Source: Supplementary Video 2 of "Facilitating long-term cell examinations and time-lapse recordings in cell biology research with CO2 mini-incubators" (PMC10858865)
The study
The authors built a portable six-well aluminium mini-incubator that sits on an inverted microscope stage. A water jacket controls temperature (37 °C) and humidified 5% CO2 is supplied. They test it as a culture chamber with two cell lines, VERO (African green monkey kidney) and MDA-MB-231 (human breast cancer).

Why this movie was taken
It is the time-lapse test with VERO cells; a companion movie shows MDA-MB-231. One well is filmed, in a single panel, in transmitted light on an inverted microscope. No fluorescent marker or drug treatment is described for the time-lapse. Medium: high-glucose DMEM with 15% serum and antibiotics. Images were taken every 5 min; the methods state 4 days, but the length of this particular movie is not stated separately. The printed clock, apparently h:min:s, reads 00:30:00 in the first frame. The last frame is black. No scale bar is visible in the first frame; magnification is not stated.

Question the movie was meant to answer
How do VERO cells behave over time in the mini-incubator, in morphology, movement and number?

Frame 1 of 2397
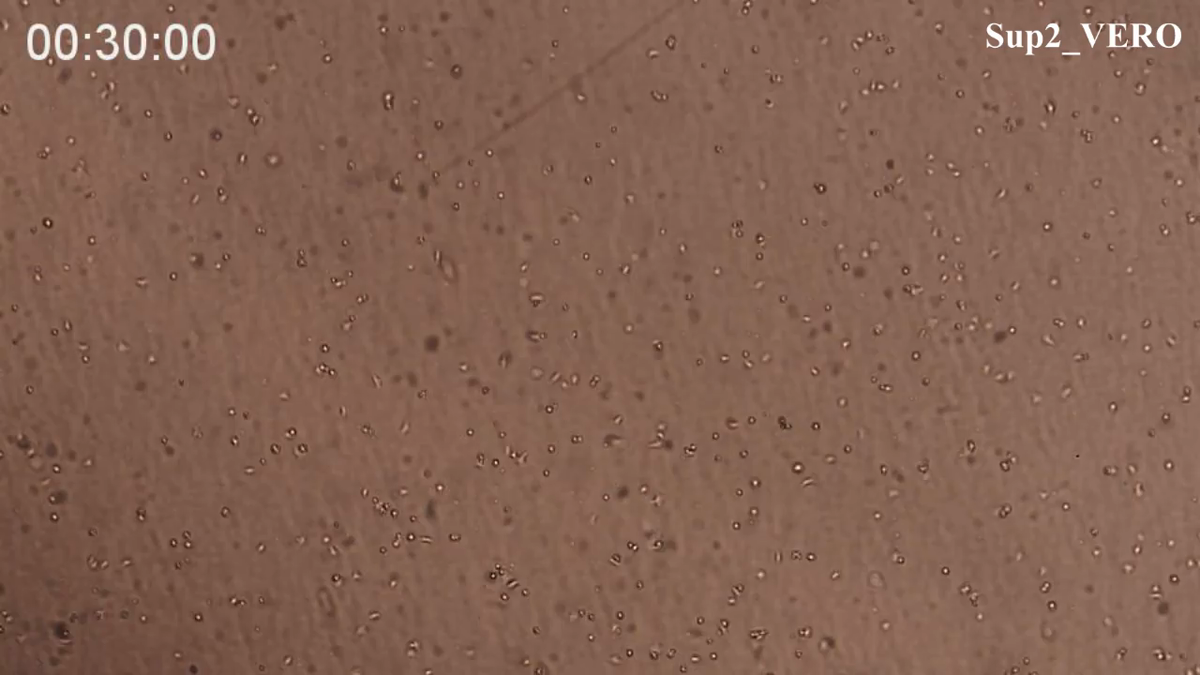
VERO cells are an immortalised epithelial line from African green monkey kidney, and they grow only when anchored. After seeding, such cells normally settle, bind serum proteins such as fibronectin and vitronectin on the plastic through integrins, and then use actin-driven protrusion to flatten, crawl and divide. As density rises they meet, form cadherin junctions and close into a cobblestone monolayer. All of this needs 37 °C, and bicarbonate-buffered DMEM needs CO2 to hold its pH, so the cells' spreading, movement and multiplication will test whether the mini-incubator keeps them healthy.

At 00:30 on the clock the population is sparse and early in attachment, or at least poorly spread. Most cells are still compact and round, and their thickness bends the transmitted light into a bright centre with a dark rim. A minority are oval or slightly drawn out, probably the first to grip and begin spreading. Most sit singly, with some pairs and short clusters; these could be cells that settled together, incompletely separated cells or recent daughters, and one frame cannot tell which. No continuous sheet exists, so nearly every cell has free substrate around it. The blurred dark spots may be floating cells or debris out of focus, and viability cannot be judged yet.

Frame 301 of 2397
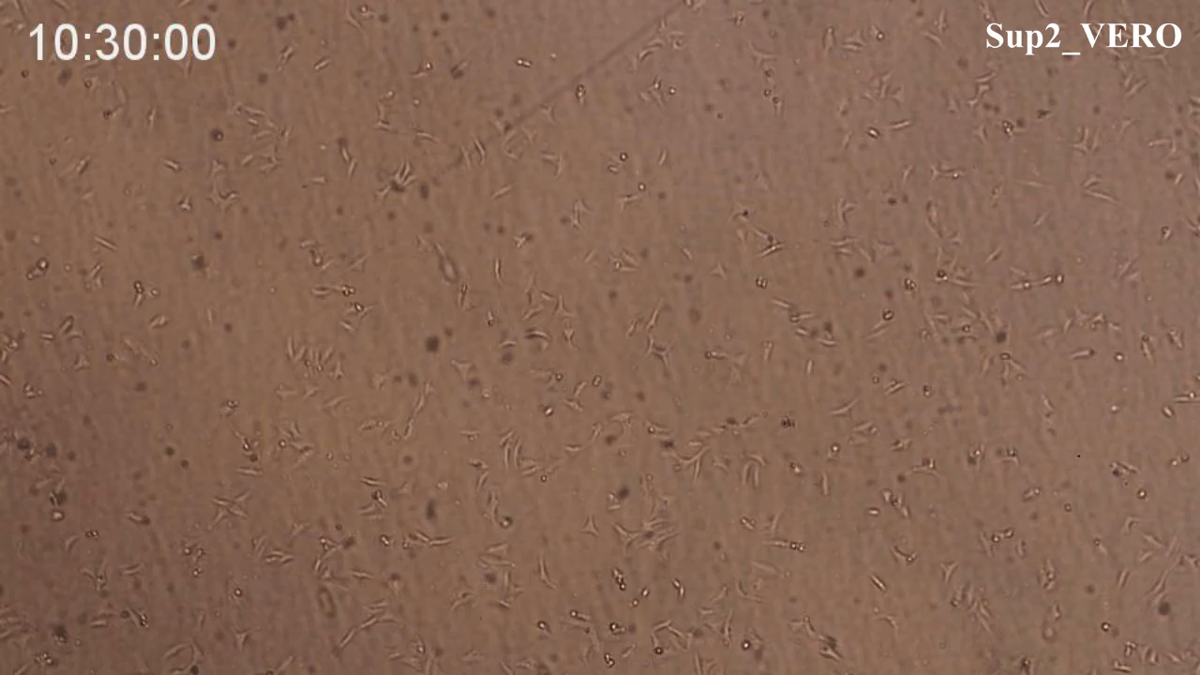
The VERO cells have anchored and spread, turning from compact spheres into flat, spindle-shaped or angular cells. Most of this happened early: many were already drawn out by 02:06 and most by about 03:50, after which shapes and positions shifted more gradually. That timing fits integrins gripping adsorbed serum proteins, with Arp2/3-driven actin growth then pushing the edge outward while contractile bundles pull the body into a spindle. The bright-centre, dark-rim look has faded because thinner cells bend less light.

A few cells already appear to divide. One spindle at 02:22 is a sphere by 02:38, a pair by 02:54 and two flattening bodies by 04:38; another, flat at 05:50, is a sphere by 06:06, splits by about 06:30 and has separated into two bodies by 07:02. Rounding, splitting and respreading fit mitosis, probably of cells seeded late in their cycle, although chromosomes are not resolved.

The spread cells also crawl and gather into loose groups, but gaps remain everywhere, no epithelial sheet has formed and any rise in number is small. Other round cells stay round and could be late attachers or dying. Many of the larger blurred dark spots stay put for ten hours, so they are probably fixed dirt rather than floating cells.

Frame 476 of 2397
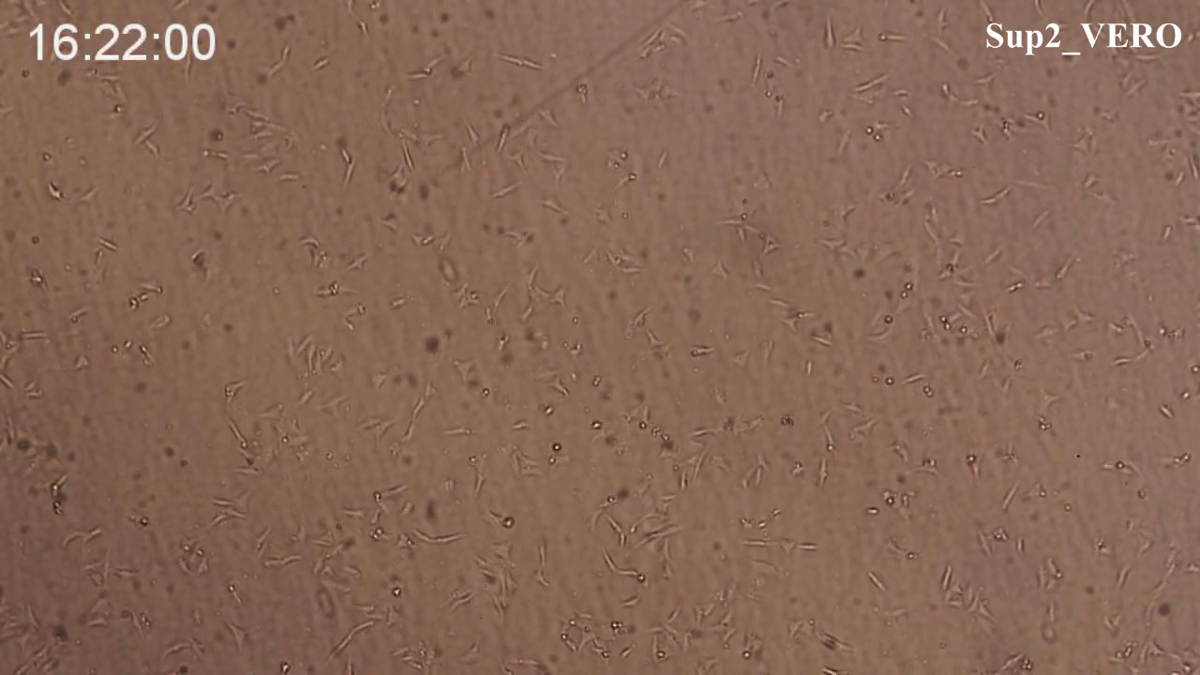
The VERO cells keep dividing one by one while the spread cells crawl. Below the centre, a cell that is still flat at 12:30 is a sphere by 13:02, starts to pair at 13:26, is a bright doublet at 14:22 and is replaced by elongated cells by 15:26. Nearby, a lone spindle at 11:58 is a sphere by 12:30, a pair by 13:02 and two spindles in line by 14:54, and a rounded doublet present at 10:30 becomes two short spindles by 11:26, which then lengthen in line. Rounding to pairing within about half an hour, then respreading over one to two hours, fits mitosis: cells normally loosen most adhesions and stiffen their actomyosin cortex to make room for the spindle, then daughters rebuild adhesions and pull apart. Chromosomes are not resolved, so this remains an inference.

Not every round cell is mitotic. Some singles and doublets stay rounded for hours, so they are more likely poorly attached, arrested or dying. Any increase in number is still small. Groups remain loose, with no sheet.

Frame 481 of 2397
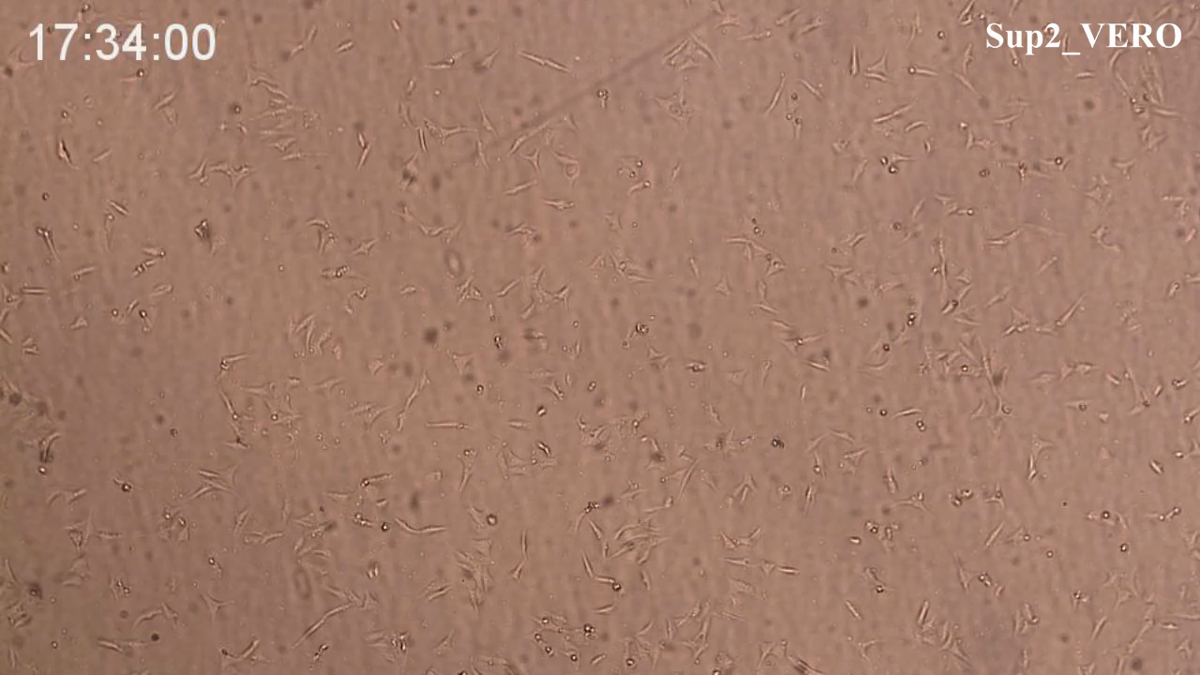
The VERO cells keep reshaping individually, but their loose neighbourhoods hold together. Cells and the dark spots shift as one rigid field, turning about 5 degrees clockwise together while the clock jumps from 16:22 to 17:34 instead of its usual eight-minute step, so recording probably paused and the dish was moved; this apparent sweep is not collective migration. Once that turn is discounted, most spindle and angular cells keep their neighbours and outlines, as in the cluster of parallel spindles and the small group of touching cells below it. Net crawling over 72 minutes is therefore modest.

The clearest changes are local. A compact doublet beside other rounded cells is a slim spindle by 17:34, which could be renewed spreading or one daughter lengthening after division. Another cell, beside a dark clump, broadens and extends arms, consistent with actin-driven protrusion balanced by contraction at its adhesions. Several round cells persist.

No clear rise in number or sheet formation is visible. Attached cells stayed spread through the disturbance, suggesting their adhesions are firm.

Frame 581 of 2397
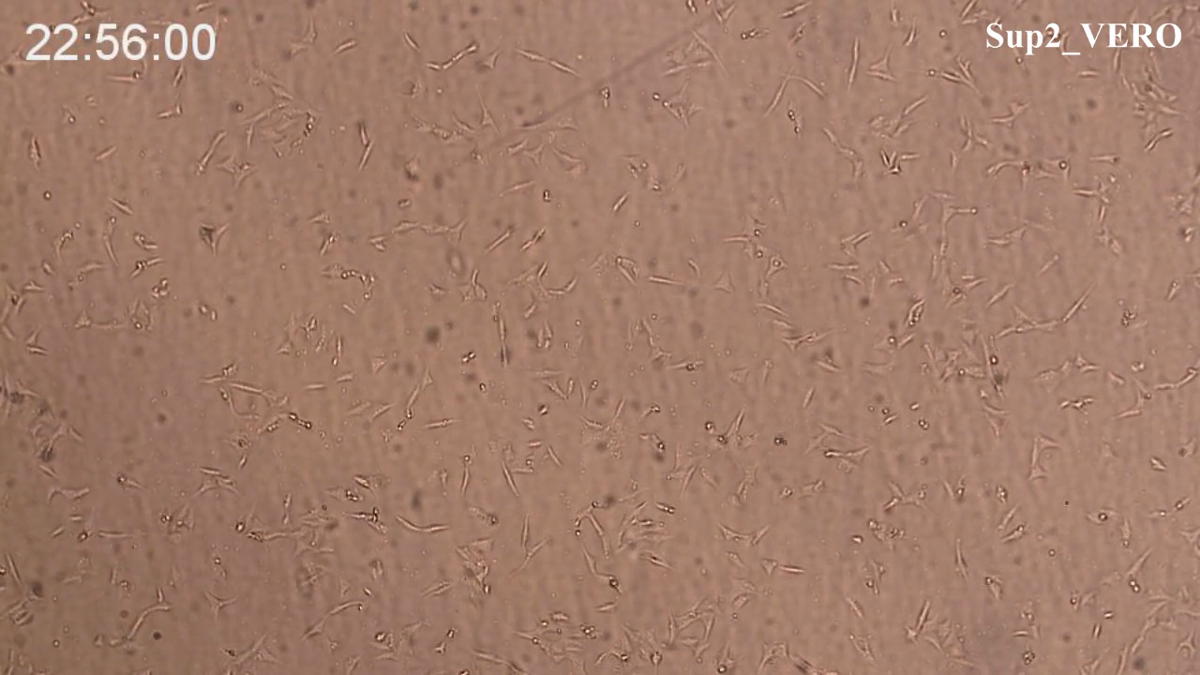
The VERO cells are now probably cycling in several places, and the population looks modestly denser. The best case is in the loose group left of centre: a drawn-out cell at 21:52 is replaced by a dark, compact body at 22:24 and by two bodies stretched in line at 22:56. Above it, a single round cell at 21:52 becomes a doublet and then two short ovals. Both sequences fit mitotic rounding, actomyosin-ring cytokinesis and early respreading. This supports the earlier inference of division, although chromosomes remain unresolved and neighbouring cells could also be rearranging.

The spread cells keep crawling and lengthening, and some groups become chains of touching spindles. Much of this appears abruptly between 19:10 and 21:52, where the clock skips about two hours, so the cells need not have sped up. Wide gaps remain. With free substrate all around, contact probably does little yet to limit growth. Some round cells persist and may not be dividing.

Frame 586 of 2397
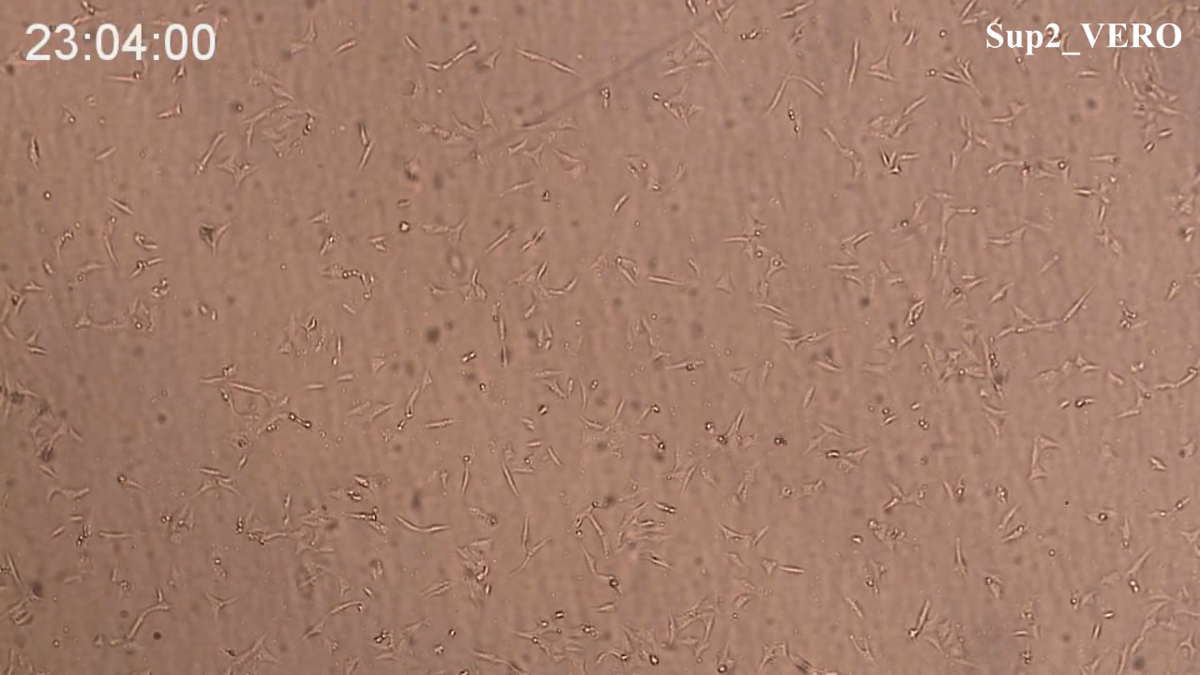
The VERO cells mostly hold their positions and shapes over these eight minutes, as expected when crawling depends on slow turnover of adhesions and actin. Spindles keep their orientation, touching cells stay together and the persistent round cells remain, so eight minutes is too short to judge growth.

One cell may be entering mitosis. At the left end of a short chain of spread cells, left of centre in the upper half, an elongated body at 22:56 is replaced by a compact, dark-rimmed sphere at 23:04, while its neighbours stay flat. In other cultured cells, Cdk1 activity dismantles most focal adhesions as RhoA-driven actomyosin tension and osmotic pressure round the cell, giving the spindle room, and this can take minutes. Retraction before death, or a loose cell settling there, could look similar; a later split into two respreading cells would favour division.

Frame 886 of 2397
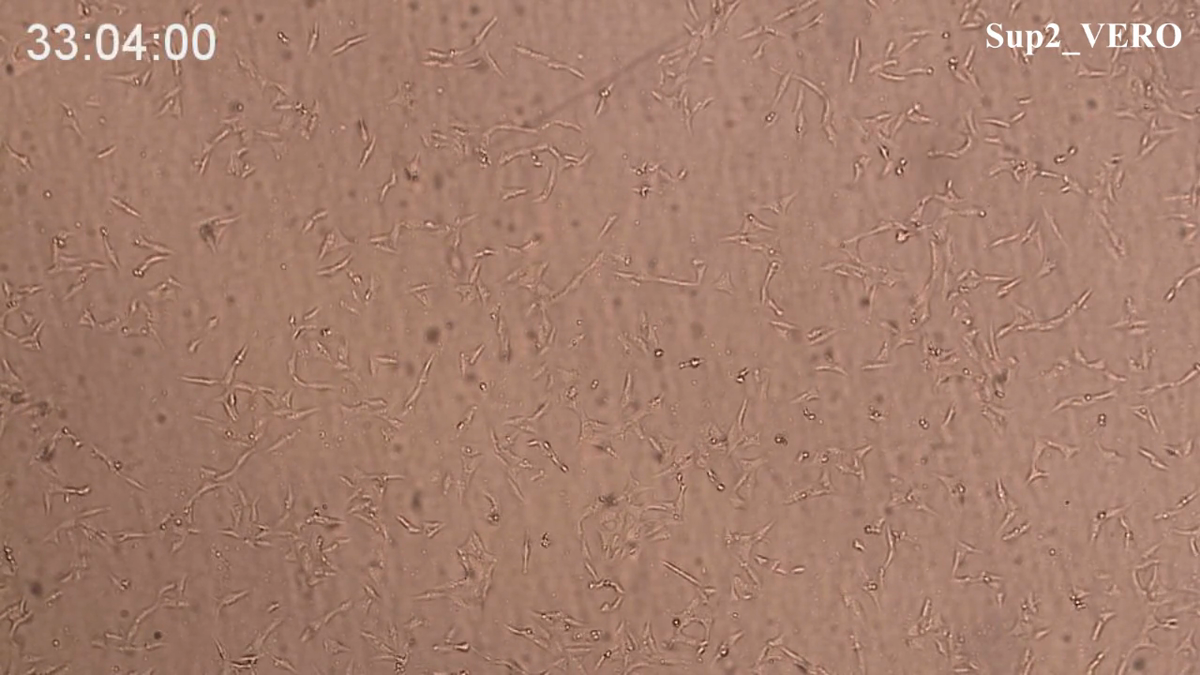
The VERO cells are now multiplying, and the daughters are lengthening into touching chains. The cell that rounded at 23:04 proves to be dividing: it is still a sphere at 23:12, has split by about 23:25 and its place is taken within the next hour by flattening bodies, one of which lengthens along the chain. Splitting within about 20 minutes of rounding rules against simple retraction before death. Another clear case lies right of centre: an angular cell, flat at 23:04, is a dark sphere at about 25:00 and two small separated bodies at 26:24, with spread, elongated cells there from 28:08. Above it, a compact cell is replaced by a drawn-out pair, then spindles. Both fit rounding, cytokinesis and integrin-based respreading within a few hours. New bright doublets near the centre at 33:04 suggest further cells are dividing, asynchronously.

The population looks denser, although round cells are about as common as before. Chains on the right probably combine new daughters with crawling cells that adhere on contact, although cadherin junctions are not visible. Some neighbours barely move, including one triangular cell, and a few round cells persist for all ten hours, too long for normal mitosis. Wide gaps still leave room for growth.

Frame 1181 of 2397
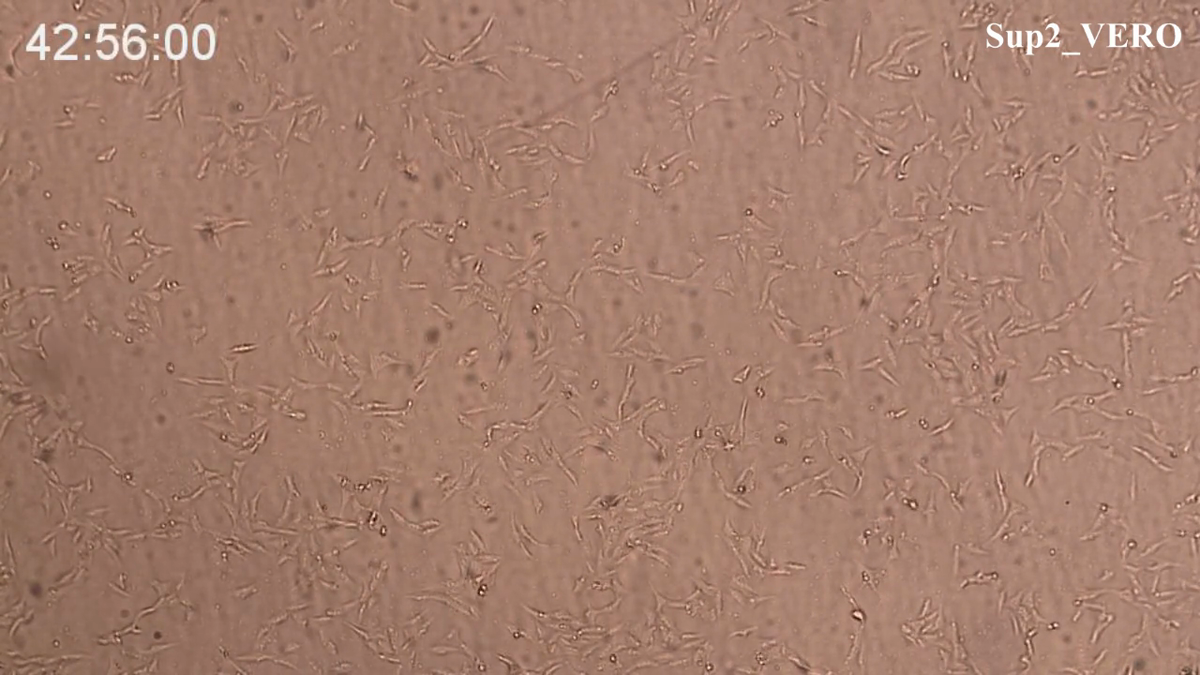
The VERO cells are now in sustained, asynchronous growth, and division inside the chains lengthens and thickens them. In a chain toward the right edge, spread cells have become a row of dark, beaded bodies by 36:24, and by 38:00 a longer, flat, wavy file occupies that place. Above it, a compact body appears at the lower tip of a long spindle at 36:24, is a doublet by 38:00, and gives way to a string of short, then flatter cells. Both fit rounding, cytokinesis and respreading. Daughters probably stay in line because the remaining adhesions and touching neighbours guide where they respread. The central doublet from 33:04 is replaced by spread spindles, supporting the earlier inference.

The cluster between these chains is fuller, through division and probably some crawling. Elsewhere, several neighbours barely move, and a few round cells at the lower right persist throughout, so they are probably not cycling. Wide gaps remain, with no cobblestone sheet, so contact is unlikely to limit growth broadly yet.

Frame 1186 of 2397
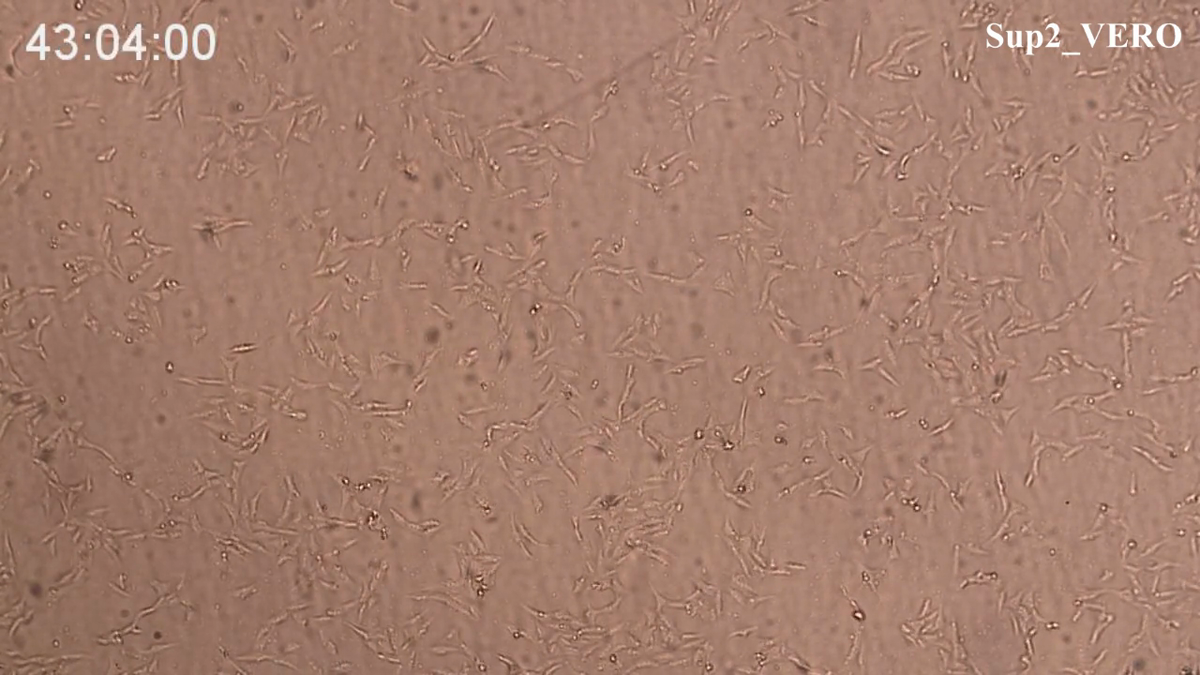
The VERO cells mostly hold their places and shapes over these eight minutes, but a few pass through fast steps of division. In the vertical string of daughters toward the right edge, one spread cell at 42:56 has pulled in to a compact, dark body by 43:04, and in the lower right an oval, dark cell beside a round one is replaced by two separate bodies. Both steps are quick enough for mitotic rounding and cytokinesis, driven in other cells by RhoA and actomyosin contraction, though eight minutes cannot show whether daughters respread. Farther down, a large cell stays rounded on a thin trailing thread, perhaps a retraction fibre that keeps it tied to its former adhesions.

In the left part of the culture, the branched and parallel spindles keep the same contacts, and the long file beside the open area keeps its bends. Their adhesions probably hold them while actin at the edges turns over on a scale too fine to resolve here. The isolated round cell beside this gap stays round, with only a slight change in its rim.

A broad, blurred shadow leaves the left edge, probably floating material, so the cells that look clearer there are not new arrivals. A handful of active cells among many quiet ones is what slow, asynchronous growth predicts in so short an interval.

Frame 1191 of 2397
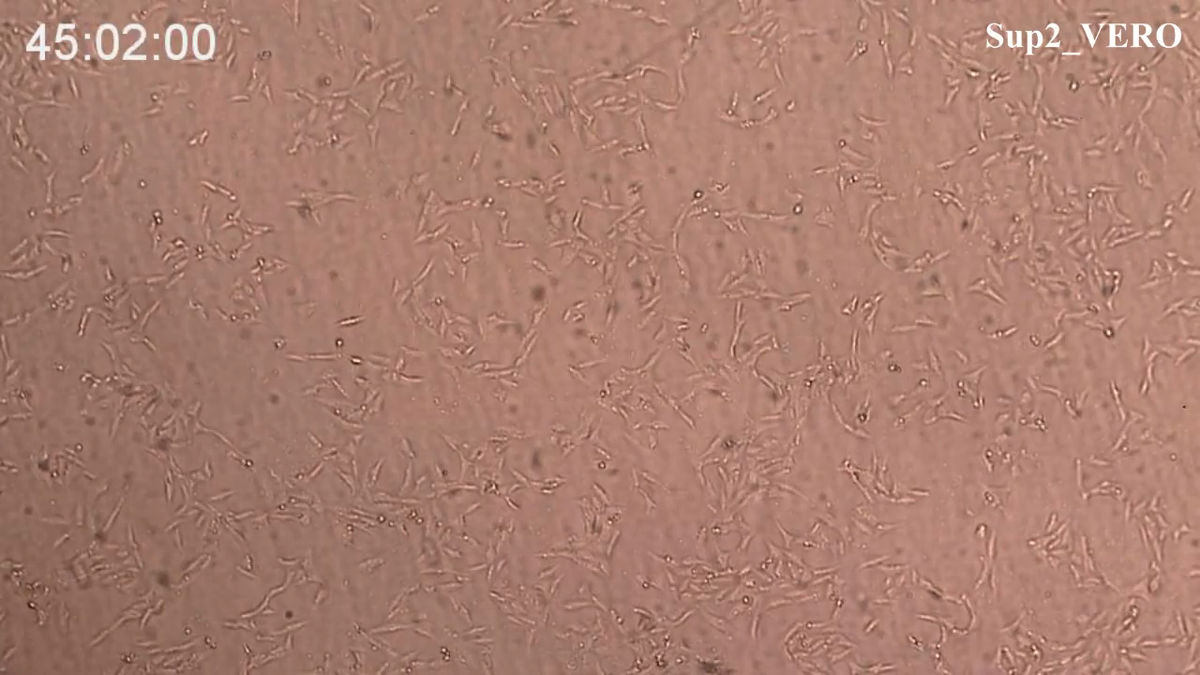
The VERO cells keep dividing their time between stable adhesion and episodes of rounding, one of which looks mitotic. Beside the isolated round cell, an angular cell in a short chain is flat at 43:04, has contracted to a compact body with a trailing point by 44:54, and is a dark-rimmed sphere by 45:02. Its neighbour in the chain also draws in, from an angular body to a smooth oval. The loss of trailing points over just eight minutes fits the last retraction of adhesions as RhoA-driven cortical tension rises, though retraction before death could look similar. The isolated cell stays compact, so it still shows no clear sign of spreading or dividing.

Toward the lower right, the large cell that was a dark sphere at 43:04 is replaced by a smaller, paler body beside a long new spindle. This would fit division and respreading during the clock gap, but the split itself was not recorded.

Spindles, files and dirt move and turn together across the nearly two-hour clock gap, so this is displacement of the dish, not migration. Cells newly visible at the left edge have therefore entered the view and cannot count as growth. Most contacts survive the displacement, and gaps remain.

